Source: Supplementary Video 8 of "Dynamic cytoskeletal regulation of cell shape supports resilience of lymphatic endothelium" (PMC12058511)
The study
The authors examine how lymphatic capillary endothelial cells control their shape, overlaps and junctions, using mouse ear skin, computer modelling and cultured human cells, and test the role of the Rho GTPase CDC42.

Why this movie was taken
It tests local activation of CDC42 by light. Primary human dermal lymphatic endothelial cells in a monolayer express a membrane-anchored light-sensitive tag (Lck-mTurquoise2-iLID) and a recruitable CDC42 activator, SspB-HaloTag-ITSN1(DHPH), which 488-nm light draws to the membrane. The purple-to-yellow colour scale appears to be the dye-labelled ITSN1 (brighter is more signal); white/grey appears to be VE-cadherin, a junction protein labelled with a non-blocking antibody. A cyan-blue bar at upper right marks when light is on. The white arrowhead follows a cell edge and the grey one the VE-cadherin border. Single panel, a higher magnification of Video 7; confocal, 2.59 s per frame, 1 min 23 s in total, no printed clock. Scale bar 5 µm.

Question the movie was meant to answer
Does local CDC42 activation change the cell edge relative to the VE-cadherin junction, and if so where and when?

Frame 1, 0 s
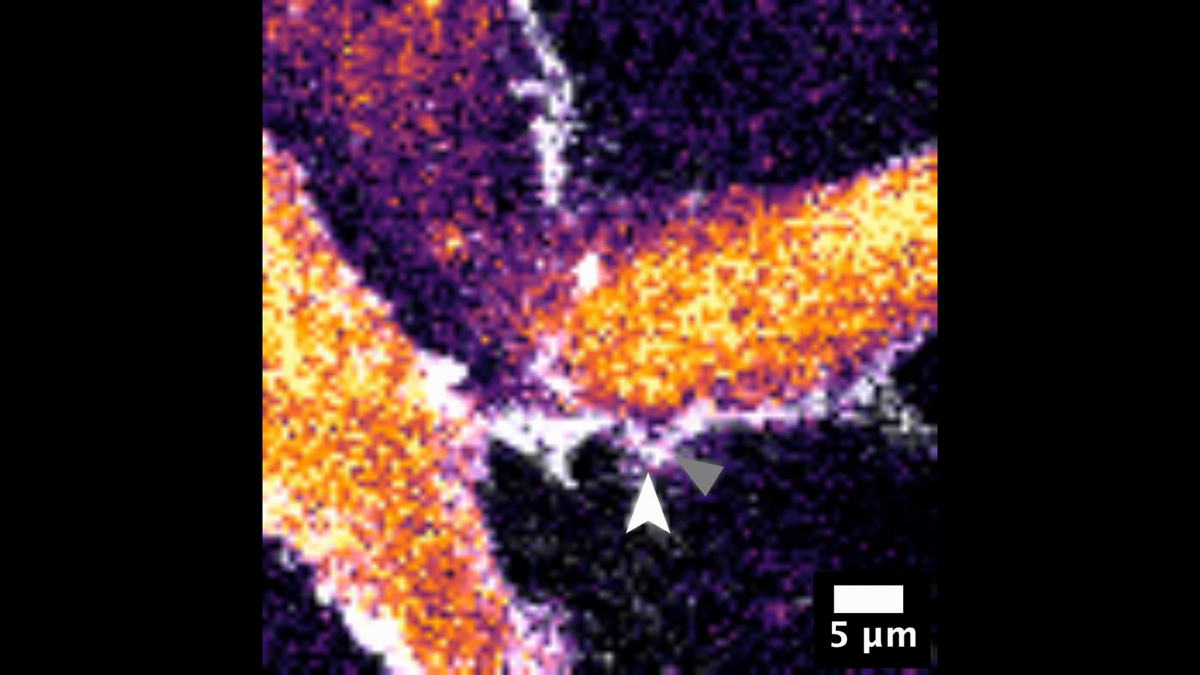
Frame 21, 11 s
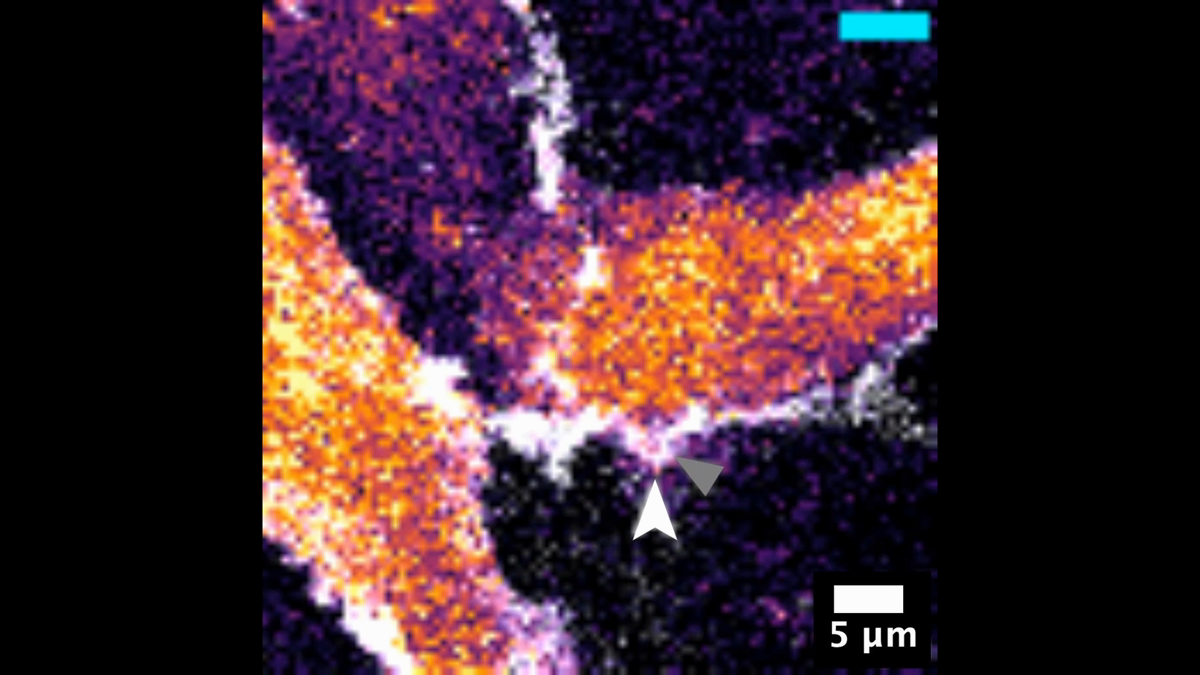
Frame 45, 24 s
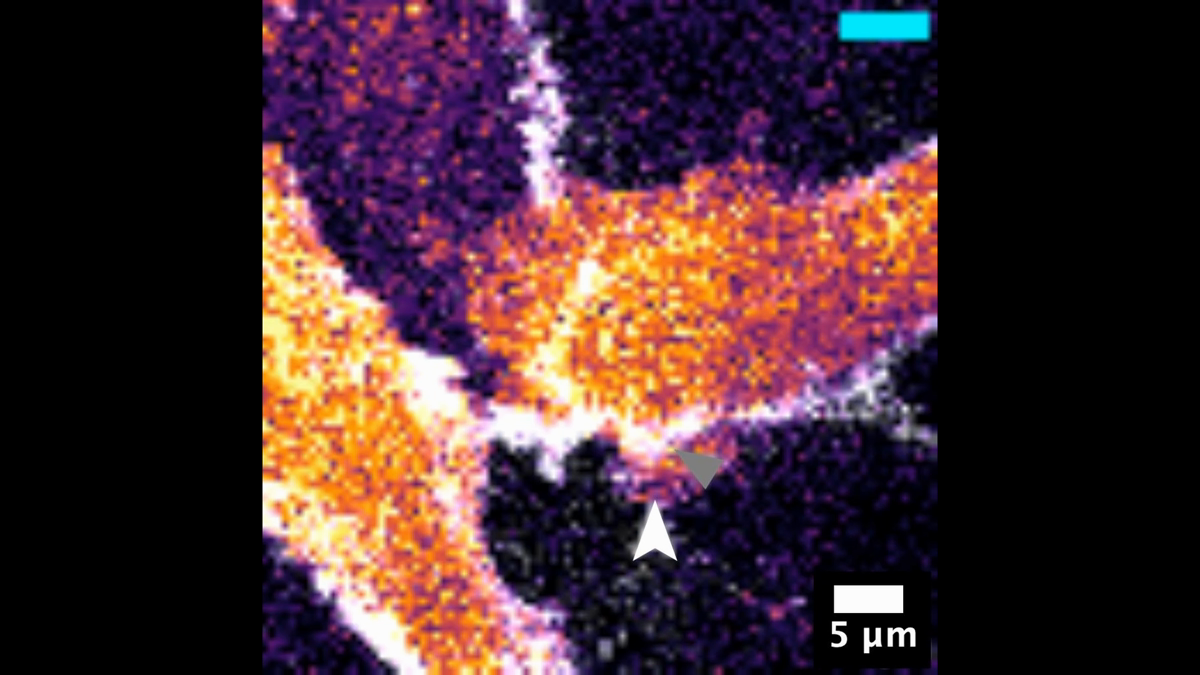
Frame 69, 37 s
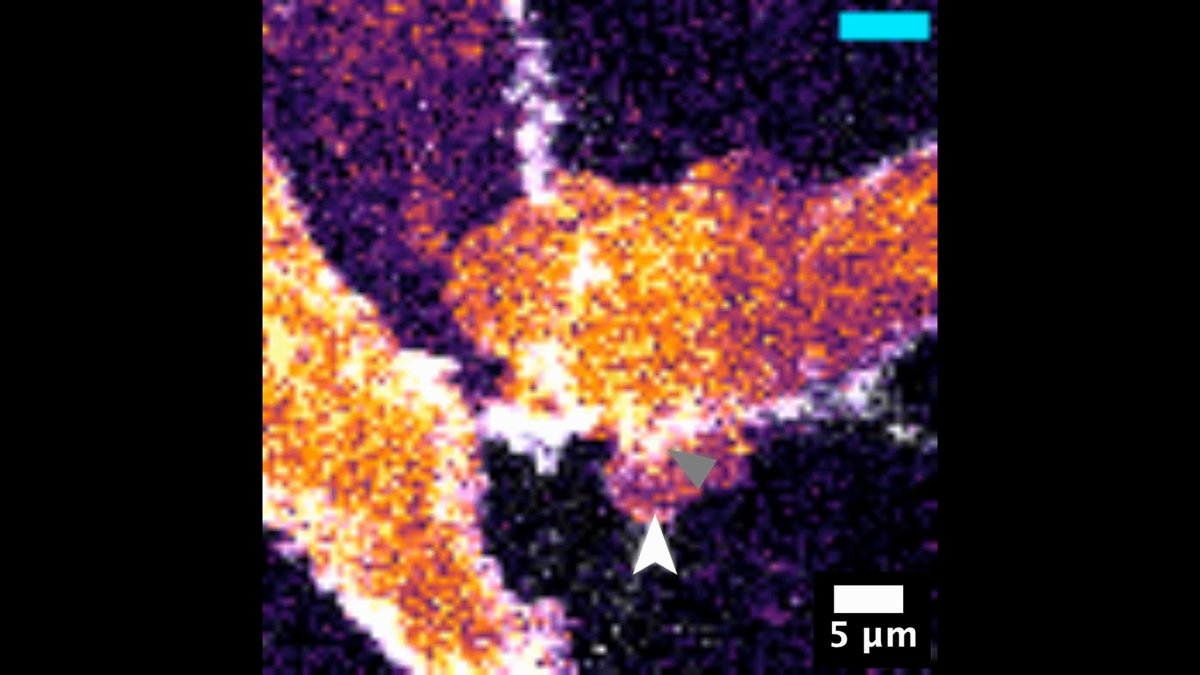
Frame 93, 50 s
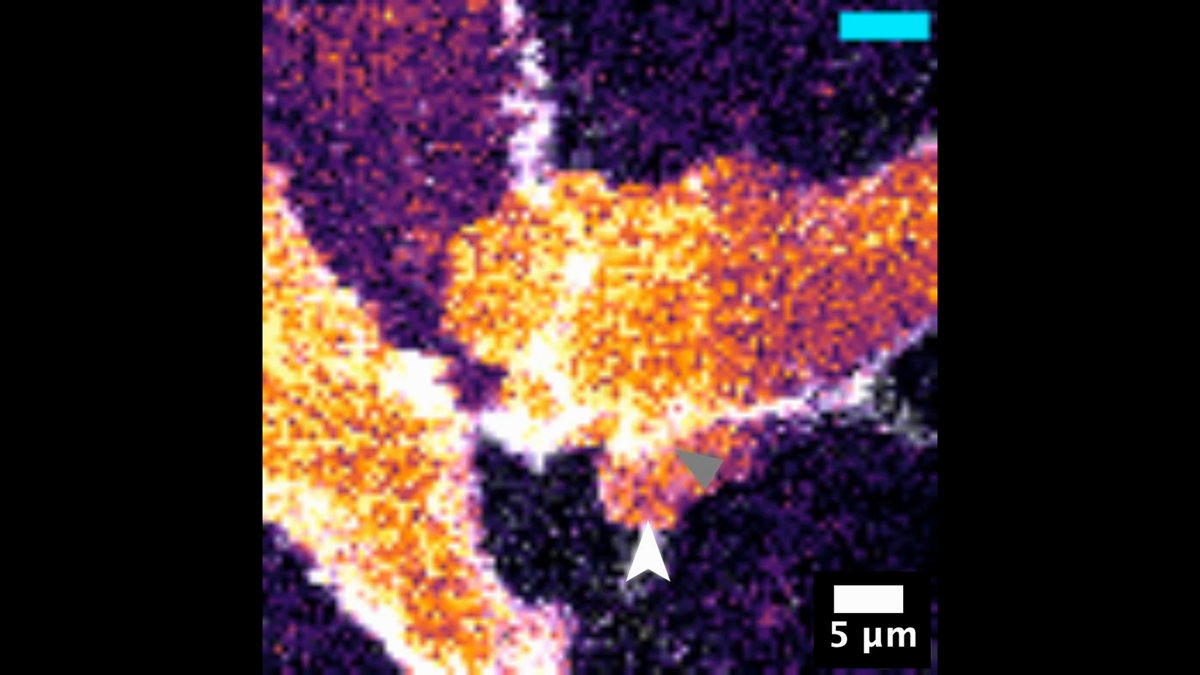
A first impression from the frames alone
Protrusions arise at existing VE-cadherin spurs, and the VE-cadherin-rich site responds later. Seen: before light, the lower VE-cadherin border is not smooth. A short, thin spur points into the dark neighbour at the marked site, and a thicker tooth hangs from the broad patch beside it. The first flap grows from the thin spur within seconds of light. The second lobe appears around the thick tooth only about 40 s later, although both sites are inside the same light. Established: in other endothelia, junction-associated lamellipodia favour stretches with little VE-cadherin. Inference: the junction's pattern before light may set where and how soon active CDC42 can push the edge out, with dense VE-cadherin delaying membrane release. The notes credit tension or actin supply and do not consider VE-cadherin density as a predictor. With two sites, this is only a hypothesis.

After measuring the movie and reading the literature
Dense junction protein not shown to delay flaps
In one recording of light-activated lymphatic endothelial cells, the cell edge under a dense junction patch began to move within about 5 seconds but stalled and emerged late, and in 0 of 3 lit cells did denser junction protein significantly go with slower early protrusion.

Light-driven CDC42 pushes flaps from the lower edge of a lymphatic endothelial cell. The first reader proposed that the VE-cadherin pattern decides where and when: a thin spur launches a flap at once, a dense patch delays the next by 40 s.

What cannot be done comes first. The claim needs many recordings and lowered VE-cadherin. Only one recording exists here, shown twice as Videos 7 and 8, with one spur and one tooth.

The two sites and their order are real. Video 7 has the colours apart, allowing clean measurement. Both sites exist before light and lie in the light box. At half-maximum the spur edge is out 2.5 um after 8 s of light and the tooth edge after 44 s.

Two details change the meaning. The tooth edge is not idle: it moves within 2.6-5 s, stalls behind the patch from about 15 to 31 s, then resumes; the merged movie hides this under white. And the spur already had faint ITSN1 beyond the border, two to five times the surroundings depending on where background is taken, so part of its quick growth is brightening. A neighbouring lobe without a spur starts as early.

Is density the brake? In 0 of 3 lit cells did more VE-cadherin significantly slow early protrusion; one cell went the other way, one was flat, and the third had only four blocks. Against that reading, two cells lean toward later onset with more VE-cadherin. A local hold at this patch remains possible: ITSN1 inside it matched the spur's level by 13-18 s, yet the edge stayed put until about 35 s, and VE-cadherin thinned in one half of the patch though hardly in the other.

I first thought a pre-existing flap predicted early protrusion. Pooled blocks say so, but cell by cell it holds in 2 of 3 at a relative threshold and 0 of 3 at an absolute one, and one of six unlit regions shows it too. An unlit cell also showed the same link with onset. It is therefore a lead, not a light-specific result. Neither cause nor mechanism is tested.

The paper reports extension past VE-cadherin borders and area gain, without site timing. Low VE-cadherin favouring junction lamellipodia is established in other endothelium, and the tool's founding paper still saw overlap with VE-cadherin blocked. What remains new is small: timed behaviour of a few sites in one lymphatic recording.

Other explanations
1. Dense VE-cadherin holds the membrane back (first reader). Needed tests: many recordings, or lowered VE-cadherin; neither can be run here. For: the tooth edge stalls behind the patch although ITSN1 inside it reached the spur's level (123 vs 129 at 13 s, 140 vs 125 at 18 s), and VE-cadherin at x=263-266 thins; VE-cadherin-onset rho leans to later in B (0.29) and C (0.34); C leans to a brake at one threshold (-0.4, 4 blocks, p=0.5), and unlit region U29 shows VEmax against final -0.53 (p=0.03). Against: VE-cadherin slows early extension significantly in 0 of 3 lit cells; A goes the other way (peak 0.53, p=0.04, both thresholds), B is near zero (-0.02, -0.01); pooled peak VE-cadherin vs final -0.01 (p=0.96), onset 0.01 (p=0.95, n=33 blocks). As a general rule about 10%; locally at this patch about 30%.
2. Later ITSN1 supply at the thin tip. For: slow rise there while the unlit body falls 146 to about 90; the reader named later ITSN1 arrival as refuting. Against: level matched the spur by 13-18 s, before the edge resumed; membrane, cytosol and thickness are mixed; ITSN1 gain predicts onset only weakly (-0.34, p=0.054). About 35%, compatible with the lead.
3. Display and threshold effects: seen in part, do not explain the stall. As a full account 10-15%.
4. Three-cell corner geometry, or a tooth belonging to neighbours: not resolvable without separate cell labels; about 25% as a contributor. Shares overlap because causes can combine.

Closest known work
Nearest: PMC10393062 (opened in passages): same Opto-ITSN tool, blood outgrowth endothelial cells. Light gives overlap and ruffling; with a VE-cadherin-blocking antibody overlap is still seen and no striking difference in VE-cadherin is reported. It cites junction lamellipodia at jagged, unstable junctions. It does not, in the passages read, time individual sites.
PMC5738342 (opened in passages): in HUVECs low relative VE-cadherin triggers junction-associated lamellipodia and overexpression blocks them. Same variable; differs in that CDC42 is not forced by light.
PMC7815704 (opened in passages): review, same low-VE-cadherin rule.
PMC6119192 (opened in passages): zebrafish protrusions emanate distally from stable junctions without dissolving them; no light, no delay predictor.
PMC4320108 (abstract only): spontaneous local lamellipodia in confluent endothelium.
Left as new: only the site-by-site timing in one lymphatic recording.

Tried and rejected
Preset flap sites as a firm, light-specific finding: withdrawn after the per-cell and unlit tests (also D). Drift: global VE-cadherin shift at most 0.4 px; local sideways shift up to 2.35 px but 0.6 px vertically, too little for 7-14 px extensions. A light-box edge between the sites: both inside. Bleaching: mean VE-cadherin steady at about 20. Curvature and starting ITSN1 inside the edge: null. Late low-threshold edges: the unlit cell also drifts 2.3-2.5 px, so late values there are not clean. Threshold choice: four of five keep spur before tooth to 4 px; absolute 70 reverses one tooth window (5.2 vs 12.9 s). Measure check: mean early displacement by the relative threshold is 4.94, 1.83 and 1.34 px in the lit cells and 0.49 px or less in the six unlit regions, so visible protrusion is detected.

